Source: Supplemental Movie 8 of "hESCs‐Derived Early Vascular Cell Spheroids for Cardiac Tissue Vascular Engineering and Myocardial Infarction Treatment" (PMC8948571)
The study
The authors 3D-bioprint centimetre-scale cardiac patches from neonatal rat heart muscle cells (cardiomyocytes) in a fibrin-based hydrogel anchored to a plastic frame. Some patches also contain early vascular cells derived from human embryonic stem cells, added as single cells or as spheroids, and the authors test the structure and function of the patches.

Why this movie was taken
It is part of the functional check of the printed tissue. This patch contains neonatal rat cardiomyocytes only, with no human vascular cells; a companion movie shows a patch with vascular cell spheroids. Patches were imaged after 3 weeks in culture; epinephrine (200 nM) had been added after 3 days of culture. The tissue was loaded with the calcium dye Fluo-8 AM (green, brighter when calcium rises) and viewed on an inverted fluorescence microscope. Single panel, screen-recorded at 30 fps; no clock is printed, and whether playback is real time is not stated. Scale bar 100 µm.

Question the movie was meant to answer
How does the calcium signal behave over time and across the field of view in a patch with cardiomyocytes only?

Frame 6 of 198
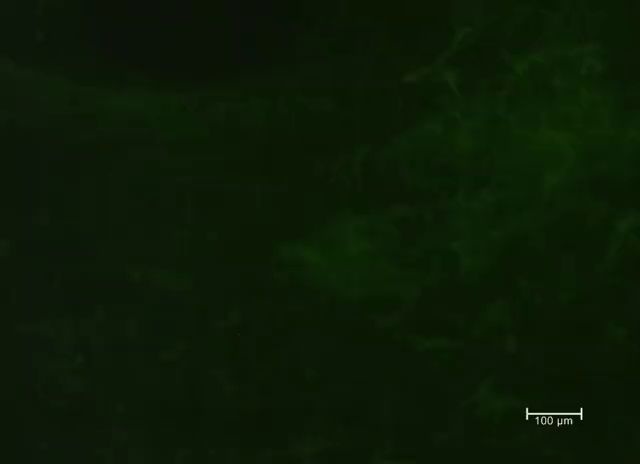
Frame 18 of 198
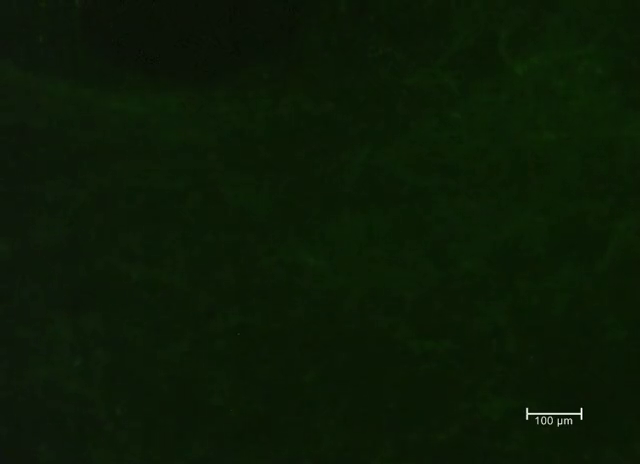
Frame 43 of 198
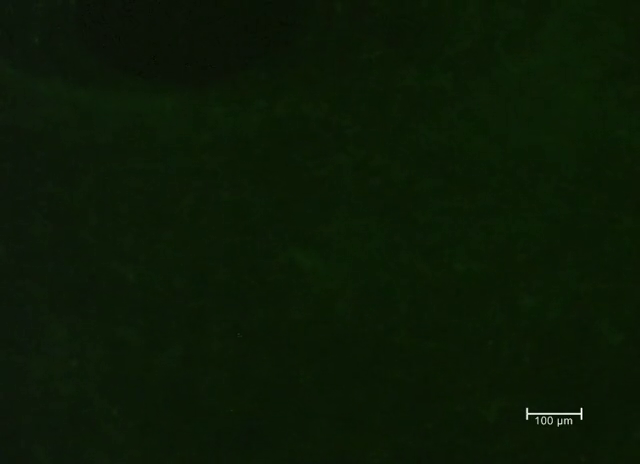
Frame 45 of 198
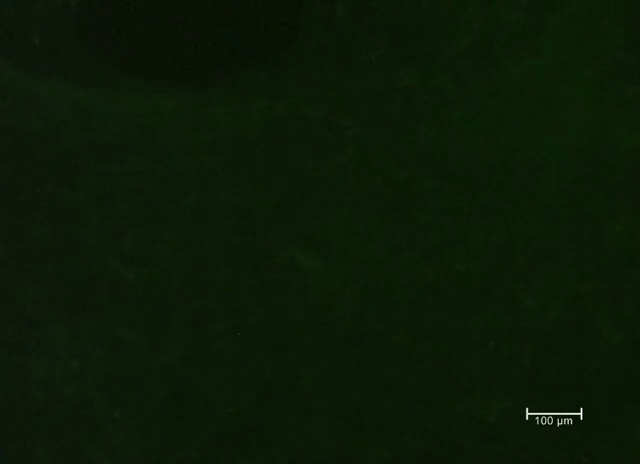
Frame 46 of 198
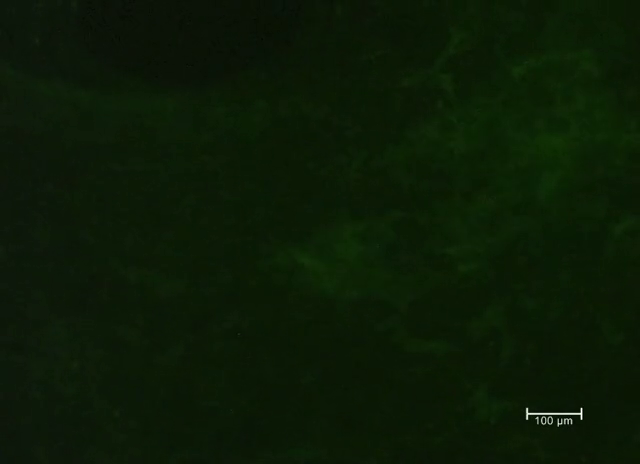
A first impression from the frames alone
Beat timing varies nearly twofold while the calcium transient keeps almost the same course. Seen: main upstrokes at frames 6, 46, 106 and 178 give pauses of about 40, 60 and 72 frames, yet each transient has a similar fast rise, short high phase and return near rest in about 25 frames. Established: release and clearance (ryanodine receptor, SERCA, sodium-calcium exchanger) are separate from the pacemaker currents and coupling that set beat timing. Inference: the instability lies upstream, in a slowing or erratic pacemaker group or variable conduction from it into this field. The pauses only lengthen, so progressive slowing from light, cooling or dye is possible, but three intervals cannot separate trend from scatter.

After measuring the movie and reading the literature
Printed rat heart patch beats at uneven intervals
In one short movie, a printed patch of newborn rat heart cells gives four similar calcium pulses at uneven intervals, which the authors' own figure already plots and which is ordinary for unpaced tissue of this kind.

The cause of the uneven timing cannot be tested here: there is no pacing, voltage signal, temperature record or light control, and there are only three intervals from one field.

What is seen is sound. In this printed patch of newborn rat heart cells, calcium rises four times, at frames 6, 46, 106 and 178, giving intervals of 40, 60 and 72 frames. The pulses change far less: half-decay takes 12, 13, 12 and 11 frames while the interval grows by 80%. Three details need correcting. At 25 frames 12-17% of the signal remains, the second beat starts before rest is regained, and the file opens during the first upstroke, so the first interval may be a few frames longer.

Shared timing is strong on the bright right side, where a free search finds the four beats in 255 of 594 blocks. On the dim left it finds them in only 36 of 486, although the left average follows each beat.

The screen recording refreshes every one to four frames. The overlaid decays argue against stretched playback, but a skip in a flat stretch cannot be excluded, and companion S9 has abrupt falls that look like lost frames or codec refreshes.

The left average lags the right in 4 of 4 beats, by 1-4 frames, near the refresh limit. A local foot at the upper right edge precedes 1 of 4 beats. Block maps of activation agree poorly between beats (r 0.23-0.42). I infer, without proof, that beats enter from that side and that timing is decided there. A similar pulse downstream does not say whether membrane currents, calcium cycling or conduction is unsteady at the source. Progressive slowing fits the order of the intervals and remains open. Bright-field movies S6 (short-long pairs) and S7 (one near-double gap) are uneven without steady lengthening; S9 is nearly regular.

None of this is new. Fig. 3G plots the same four beats, with peak spacings matching the movie at 1.88-1.93 pixels per frame. The passages read mention synchrony and unchanged frequency, not irregularity. The figure's 1 s bar spans about 24 frames against a stated 30 fps. Neonatal rat monolayers are known to show interval scatter, pauses and several activation sites (PMC4452796), and rat engineered heart tissue in epinephrine alternates bursts and silence (PMC4160570). The finding is real, already plotted and ordinary. Four beats per recording are a weak basis for saying frequency is unchanged.

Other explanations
Progressive slowing (cooling, light, dye, medium change): the 3 of 3 ordered intervals in S8 fit it, and S9 also goes 47-51-52; not testable with three intervals. S6 and S7 do not simply lengthen, but they are bright-field, without dye excitation, so they do not test a light or dye effect. Dark-gap level fell only 18.9 to 18.6. About 0.22.

Recorder or codec timing error: updates are uneven, S9 has abrupt whole-field falls at frames 103-104 and 204-207, and S6 has a jump near 549. In S8 the four decays overlay in frame time and show no such fall. A few frames of error are likely; making all of 40 versus 72 is unlikely, about 0.08.

Block of a regular focus: 40/60/72 is not 2:3:4 of 20 frames (would be 80). S7 has one near-double gap (130 against 68-76). Not separable from focus irregularity in one field; included in the best explanation.

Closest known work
PMC4452796 (opened), nearest: neonatal rat monolayers on glass or PDMS; measures SD of interbeat interval and pauses over 3 s; a Fluo-4 example at 3.55 +/- 1.44 s with three activation sites. Same: cells, AM calcium dye, irregular intervals mapped to where activation starts. Differs: 2D, 48 h culture, not printed.
PMC4160570 (opened): rat engineered heart tissue in 50 nM epinephrine shows bursts (4.4-4.6 Hz, 8-10 s) separated by 30-40 s silence as a 'typical and reproducible' pattern. Same: 3D rat tissue, epinephrine, no provocation. Differs: much faster within bursts, contraction readout; single beats at tens of frames are not bursts.
PMC3123623 (opened): interval fluctuation in two cardiomyocytes coupled through fibroblasts; differs in scale.
PMC8178324 (not opened, search listing): cluster interbeat intervals.
Left as new: nothing beyond one more instance, in a printed patch, already drawn in Fig. 3G.

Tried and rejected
Whole-movie time stretch (decays overlay). Duplicate-frame padding (no exact duplicates; similar update rates in the two longer intervals). Integer block of a 20-frame rhythm (72 is not 80). Spheroids steadying rhythm (S7 speaks against, n too small). My earlier claim that every block shares the intervals: the search window partly forced it, and the free search supports it on the right only. My earlier 'left follows by 1-5 frames' from block medians, whose quartiles ran below zero in two beats, is replaced by regional lags. The slow decay of beat 1 came from a low first-frame baseline and vanished with a common floor.

